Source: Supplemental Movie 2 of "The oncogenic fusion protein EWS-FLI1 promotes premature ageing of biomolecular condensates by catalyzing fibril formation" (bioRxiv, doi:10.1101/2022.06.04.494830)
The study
The authors use purified recombinant human proteins, with no cells, to test how the DNA-binding domain of FLI1 (FLI1 DBD) affects droplets (biomolecular condensates) formed by the low-complexity domain of EWS (EWS LCD).

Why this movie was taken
It belongs to a set of four comparing EWS LCD droplets alone or with another protein domain (FLI1 DBD, or the EWS RNA-binding constructs RRM or RRM-RGG2). This one is most likely EWS LCD with FLI1 DBD; the caption gives only the movie number, so the sample is inferred from the order in the text and the appearance of the frames. In the related still images both proteins were at 25 µM in 100 mM NaCl; conditions for the movie are not stated. Single panel, transmitted light (greyscale), apparently no fluorescent marker. The scale bar appears to read 20 µm. Frame interval and total duration are not given.

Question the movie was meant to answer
How do the droplets behave over time, including when they touch one another?

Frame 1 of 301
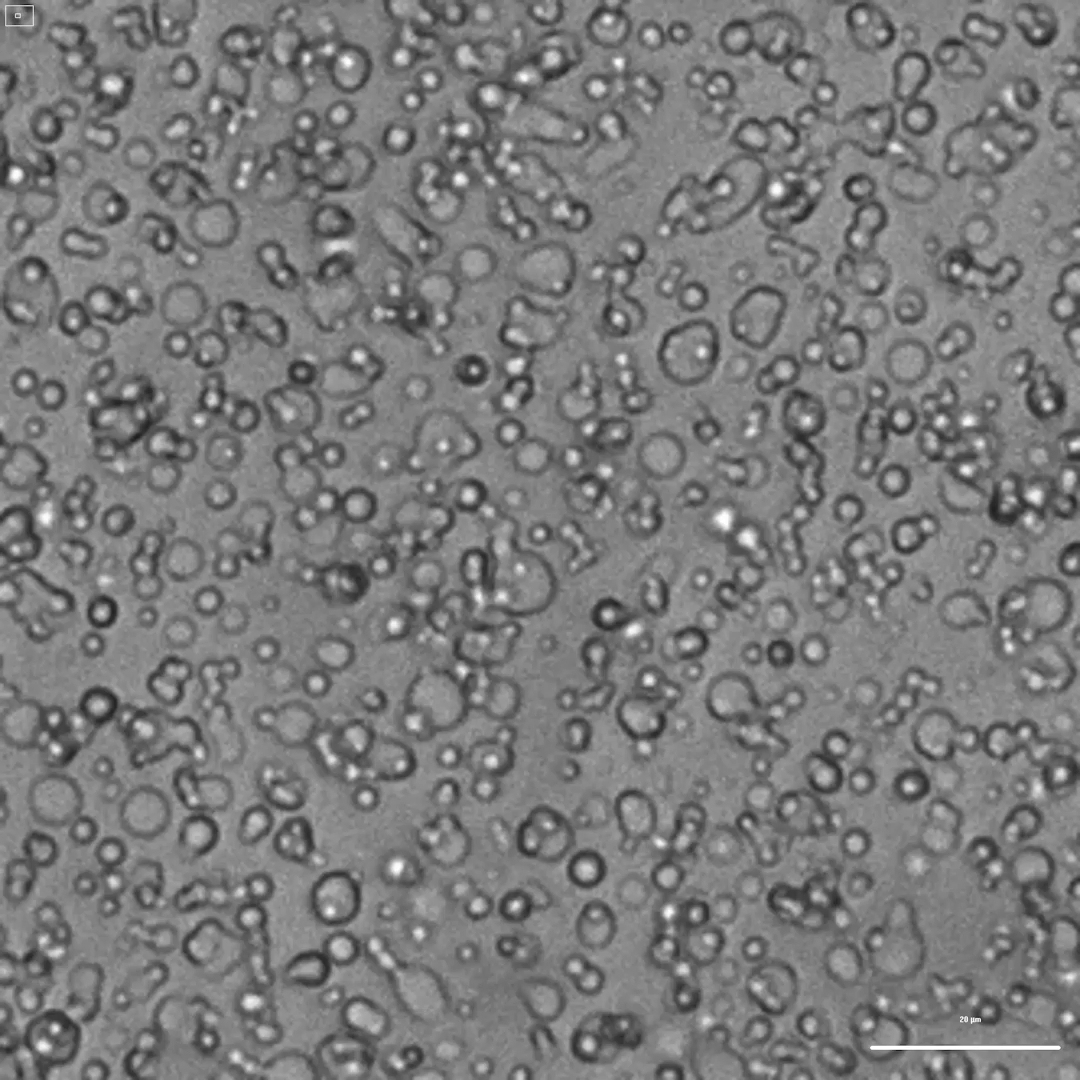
The system is purified protein in buffer that has separated into a protein-rich condensed phase and a dilute solution around it, seen without a label because condensed protein refracts light differently. EWS LCD is disordered and rich in repeated tyrosine-containing motifs; in related proteins, many weak, short-lived contacts between such residues hold the droplets together. The sample probably also contains FLI1 DBD, a folded, positively charged ETS domain whose basic residues could contact LCD tyrosines and so alter how tightly the network holds. Nothing here distinguishes the two proteins or shows where FLI1 DBD sits.

The movie tests material state. When liquid droplets touch, surface tension drives them to merge and round up, while viscosity resists; a more elastic or gel-like network slows or arrests that relaxation.

Phase separation is already well advanced: the protein has formed abundant condensates, from about a micrometre to several micrometres across. Many are round, as surface tension favours, but others are joined as dumbbells, bent chains, pear shapes and lumpy clusters. These look like contacts that have not finished relaxing, suggesting slow fusion, although one frame cannot separate slow from arrested or merely overlapping droplets. The broad, faint-rimmed bodies have probably settled and spread on the glass.

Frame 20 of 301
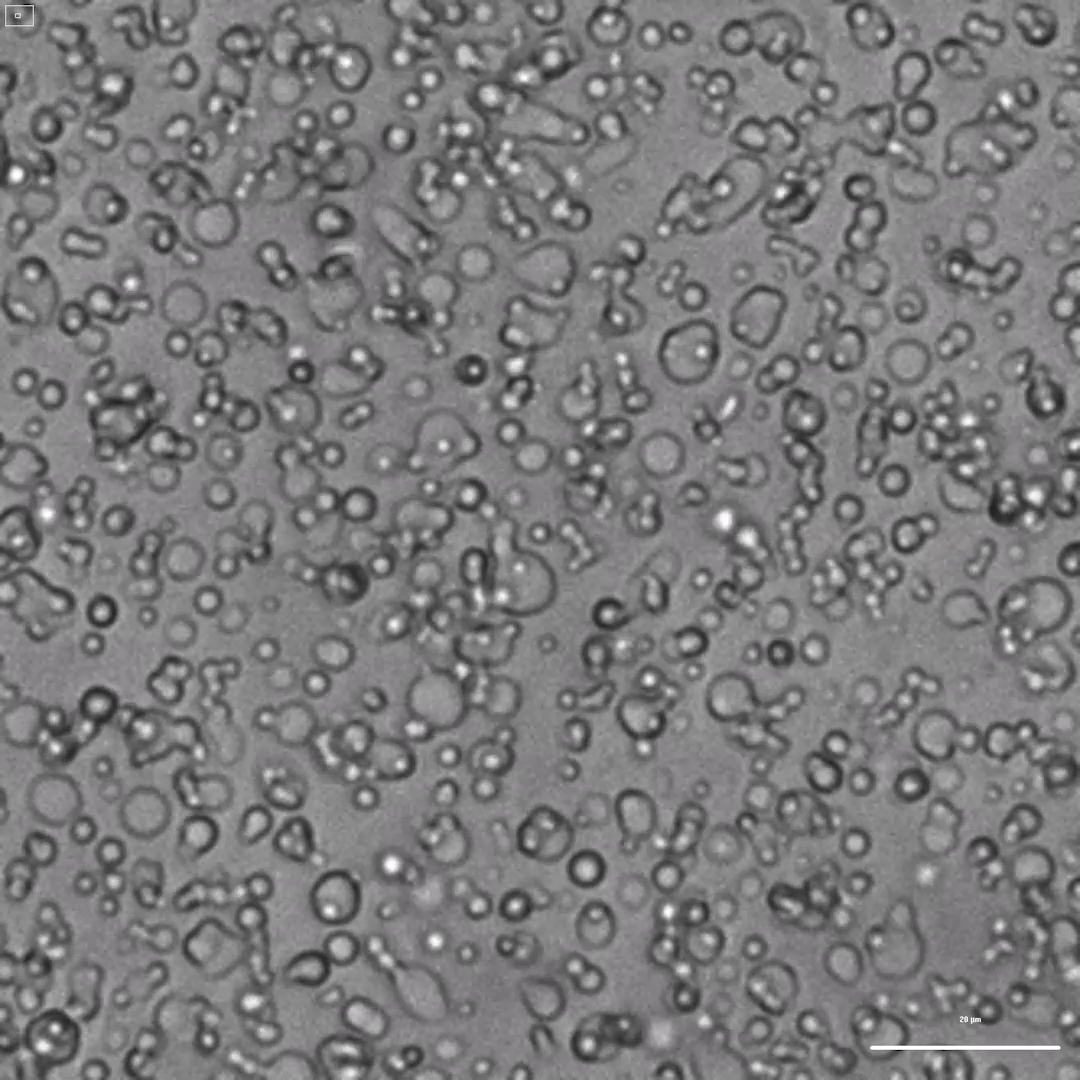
The condensates are barely relaxing: joined droplets keep their necks and irregular outlines across these 20 frames. The same dumbbells, bent chains and pear- or teardrop-shaped bodies persist almost unchanged, although surface tension should pull each toward a sphere. This favours very slow or arrested fusion over a snapshot of rapid merging. A network of long-lived LCD contacts, perhaps reinforced by FLI1 DBD, could resist that flow. However, isolated droplets also stay in place, so most are probably stuck to the glass, and adhesion could hold shapes too. Without a frame interval, viscosity cannot be estimated.

The visible change is mostly in droplets still suspended above this layer. A few bright or blurred bodies shift, fade or newly appear, and a pale, elongated body comes to lie beside a droplet near the centre without merging. Settling probably supplies new contacts faster than existing ones round up.

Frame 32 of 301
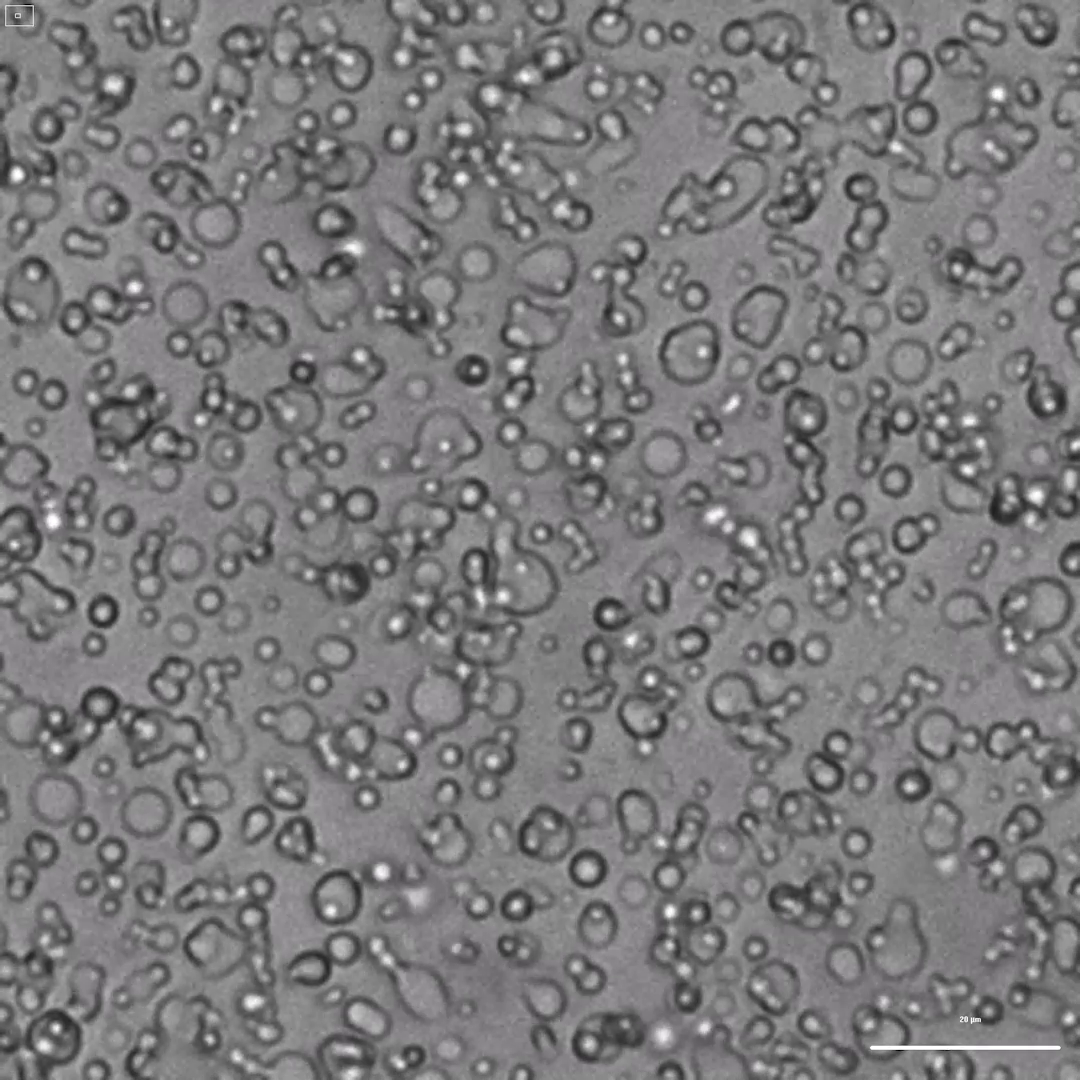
The settled condensates remain locked in shape while droplets from the solution above keep joining them. One small droplet shows how contact begins: its bright, out-of-focus spot drifts toward a neighbour below the centre, dims and sharpens as it nears the glass. By about frame 26 it lies against that neighbour. The two still look like separate lobes at frame 32, so contact has not led to visible coalescence, though they could be adjacent rather than truly joined.

Other suspended bodies gain definition or brightness as they drift, consistent with sedimentation of dense, protein-rich droplets. Meanwhile the older dumbbells, chains and teardrops keep their necks.

This strengthens the earlier idea that droplets arrive faster than they relax, which would build up irregular clusters. The resistance probably lies in a slowly rearranging LCD network, possibly stiffened by FLI1 DBD, but adhesion to the glass remains an alternative, and a few frames cannot separate slow fusion from none.

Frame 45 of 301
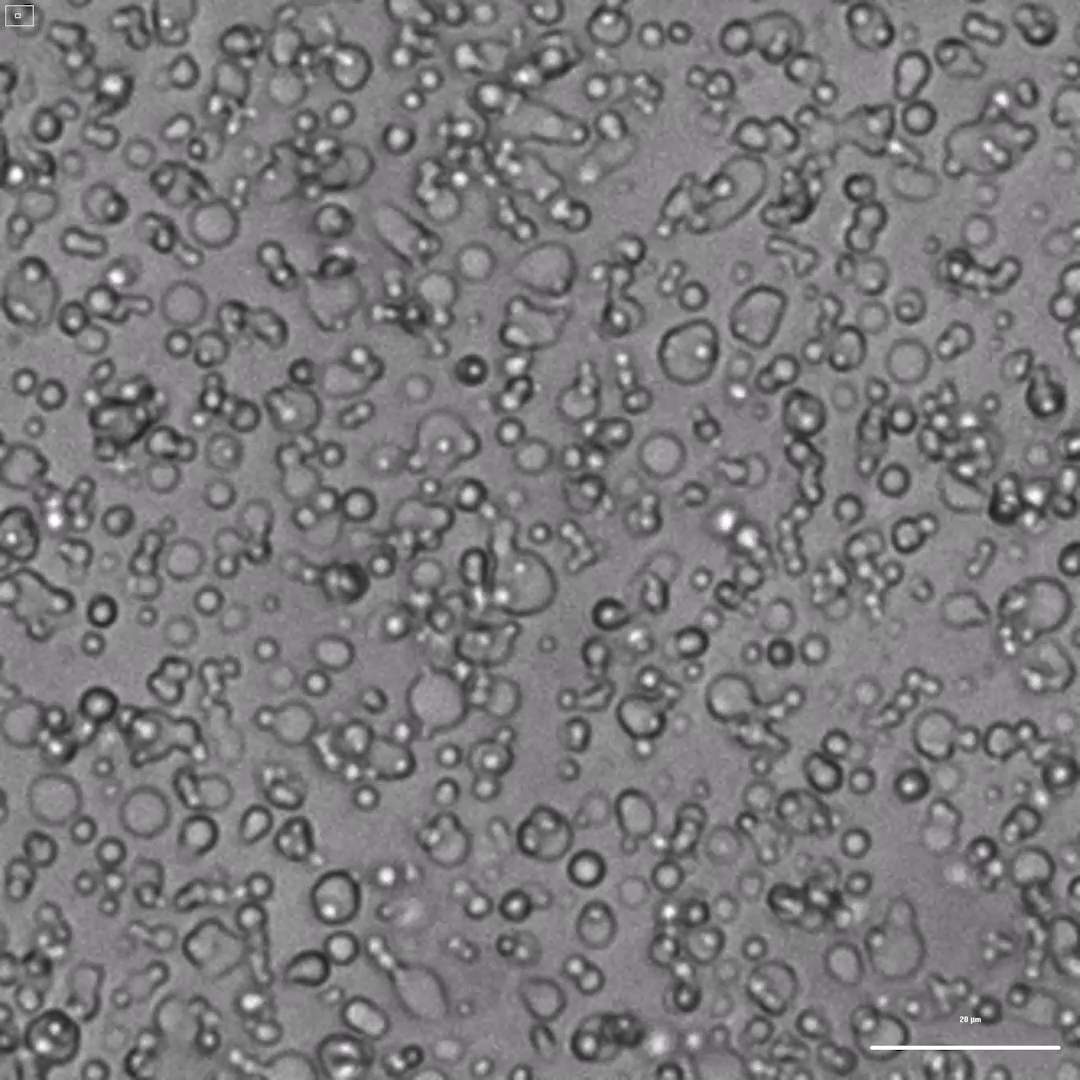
Droplets still in suspension keep moving among the settled ones, while the settled network shows no measurable relaxation. The teardrop near the scale bar keeps its narrow end, and the chains and two-lobed bodies keep their necks.

The mobile bodies are more informative. A bright, elongated body beside the largest droplets right of centre shifts and now appears as two stacked lobes, probably a joined pair that has tumbled while drifting. A small branched cluster above the scale bar also changes focus and outline without compacting into a sphere. If both are freely suspended, glass adhesion cannot explain their persistent shapes, which tips the balance toward slow flow within the protein network. Passing neighbours that merely overlap remain possible.

Proximity does not guarantee capture: a blurred droplet beside a pale two-lobed body drifts away from it, probably because it lay higher in solution. Its departure therefore says little about stickiness, or about any contribution from FLI1 DBD.

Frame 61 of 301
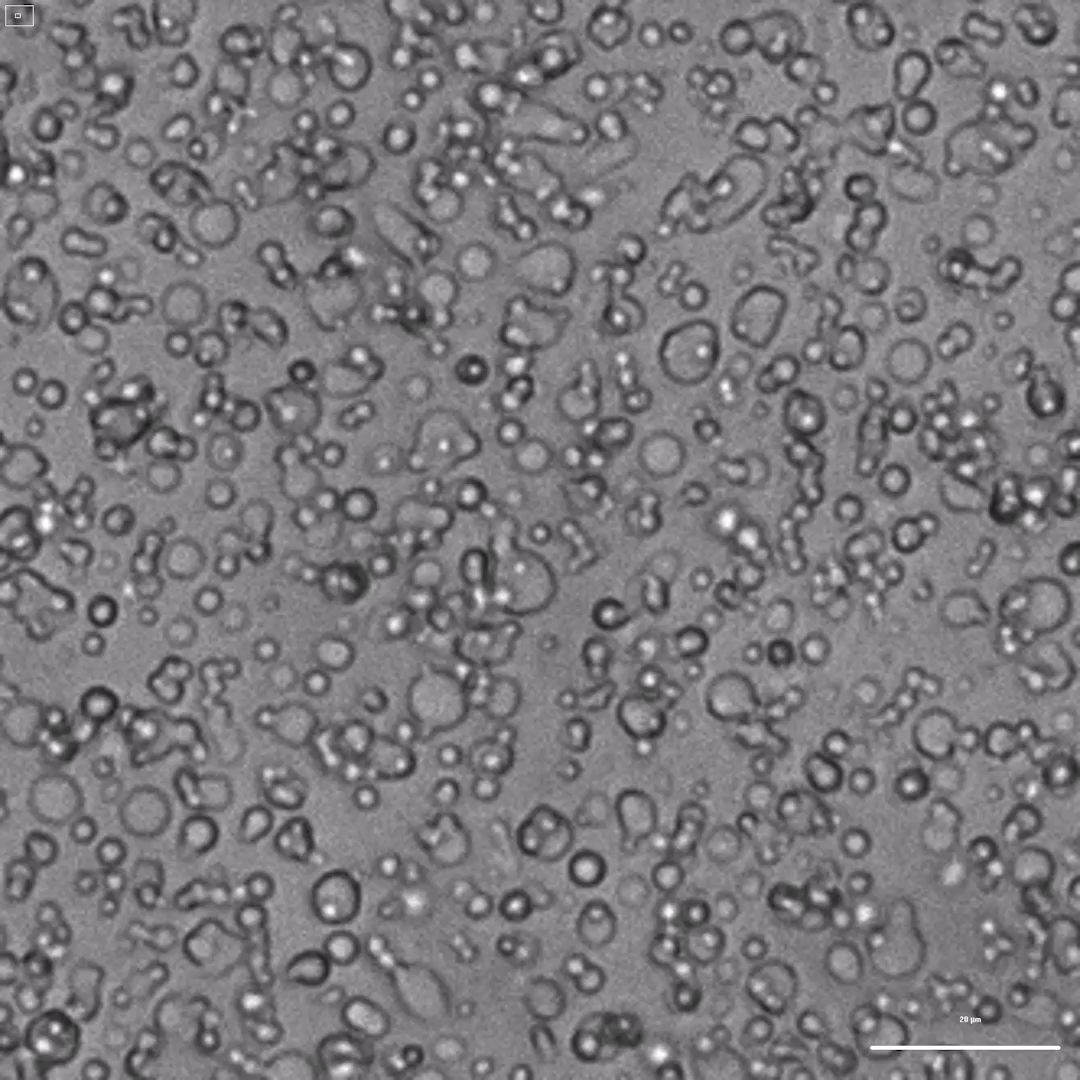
Sedimentation is still reorganising the suspended droplets, while the settled condensates hold their shapes. A diffuse, elongated body in the lower part of the field, left of centre, gathers into a compact bright spot by about frame 56. This looks like rounding up, but a droplet sinking or tilting through focus would produce the same change, so I would not count it as fusion. Just above it, a bright blurred droplet becomes a sharper, ringed one, consistent with its approach to the glass. Near the centre, a bright granular body fades among its neighbours without any of them visibly enlarging, so its protein need not have been absorbed.

The large neighbouring droplets right of centre stay separate, and the necked bodies and long-tailed teardrops persist. Close neighbours therefore still give no clear coalescence. A slowly rearranging LCD network, perhaps strengthened by FLI1 DBD, remains a plausible cause, but surface pinning could also keep settled droplets apart.

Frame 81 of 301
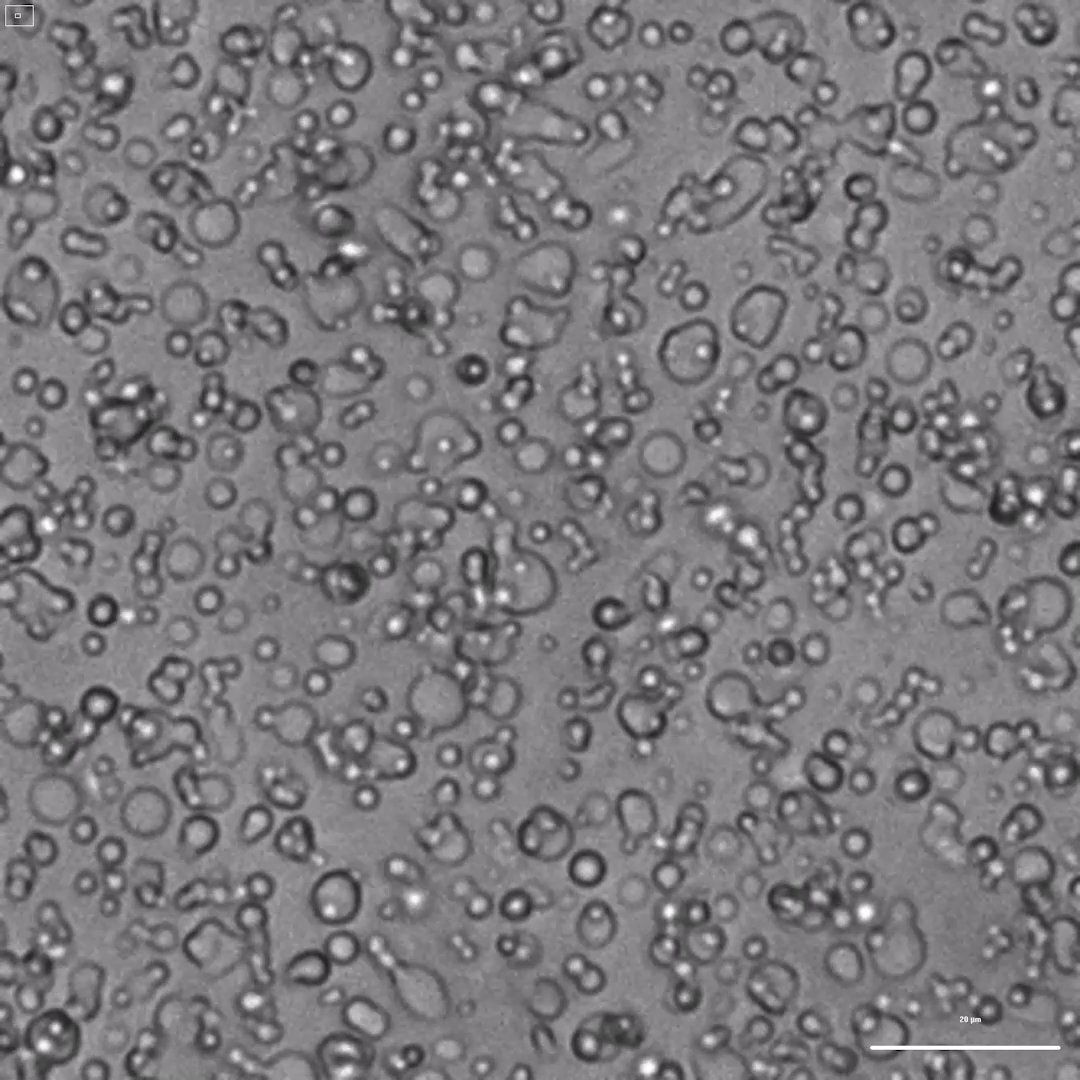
A droplet still in suspension moves over a settled condensate without a joint being established. The blurred, bright droplet below the pale two-lobed body, above the scale bar, moves up and reaches its lower end by about frame 66. From about frame 70 it lies over the lower lobe as a dimmer patch, while the pale body's own outline shows through unchanged. By frame 81 the patch stretches from that lobe toward a dark-rimmed neighbour, so the apparent extra lobe is the visitor itself and not a lengthened chain.

The droplet is probably higher in solution than the condensate, or resting on it. Either way its protein has not visibly entered the larger body, which neither swells nor gains a neck. This is a contact or near-contact without coalescence, and it cannot say whether slow exchange of LCD contacts, a thin film of buffer or a simple difference in height keeps the two apart.

Elsewhere suspended droplets keep drifting between neighbours, while the older necks and teardrops show no measurable relaxation.

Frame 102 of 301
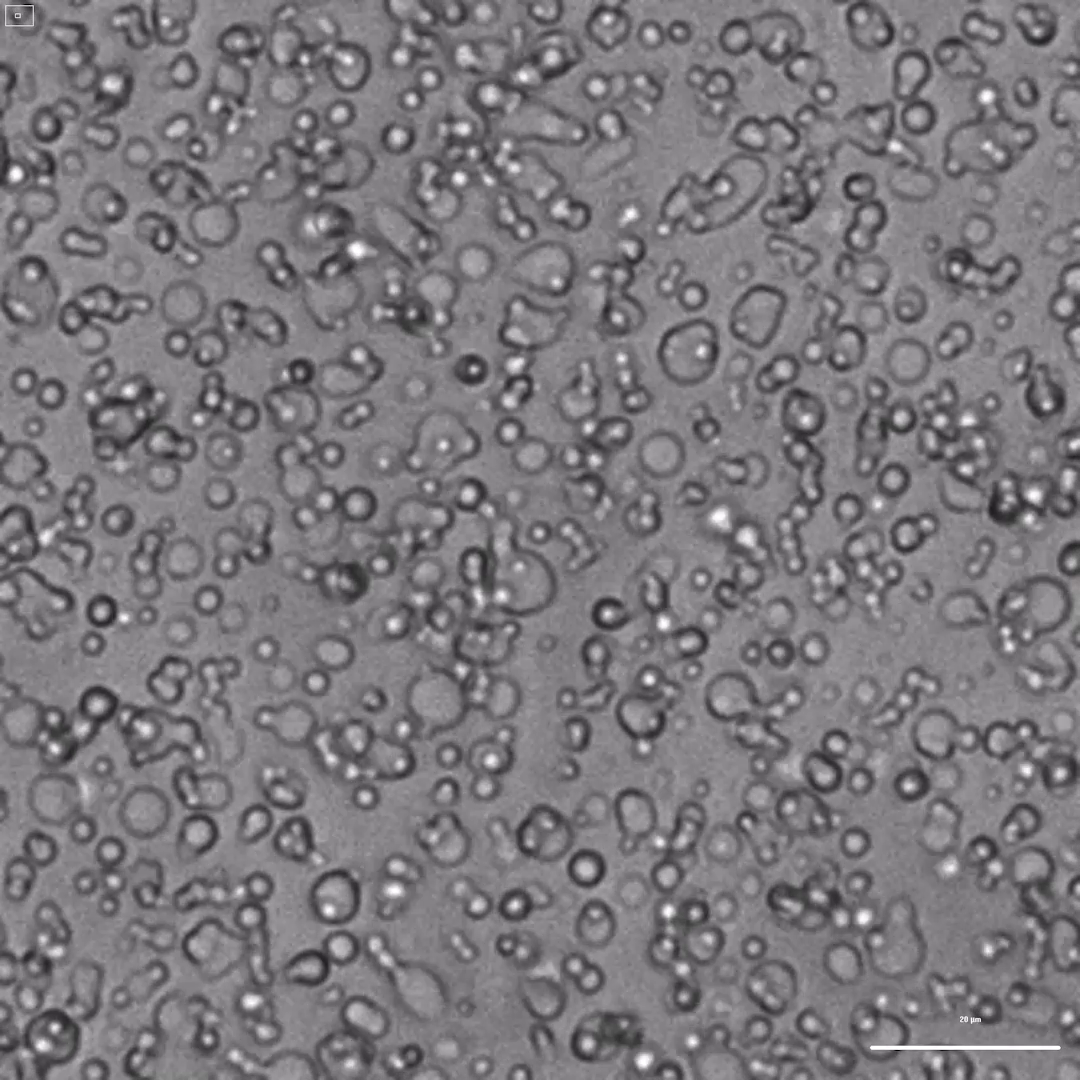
Suspended droplets wander over and between settled ones without being absorbed, while the settled condensates show no clear relaxation. The large droplets right of centre stay separate, and the teardrops and older chains keep their necks.

Above the scale bar, the droplet that lay over the pale two-lobed body slides off it toward the dark-rimmed neighbour by about frame 84, and from about frame 94 lies just beneath the pale body as a compact bright spot. The pale body is left with the outline it had before, so no material was visibly exchanged.

In the upper left, a bright droplet moves over a ringed droplet that has kept its place since the start. By frames 88 to 90 the ringed droplet has a bright middle, and by about frame 94 the bright part lies against its left side. This shifting overlap makes the ringed droplet look dark at one moment and granular at another. Below and left of centre, a blurred droplet moves up beside a small two-lobed body, possibly making a new contact but with no visible coalescence.

Droplets therefore come close repeatedly without merging, but closeness in projection does not prove touching, and no event isolates an effect of FLI1 DBD.

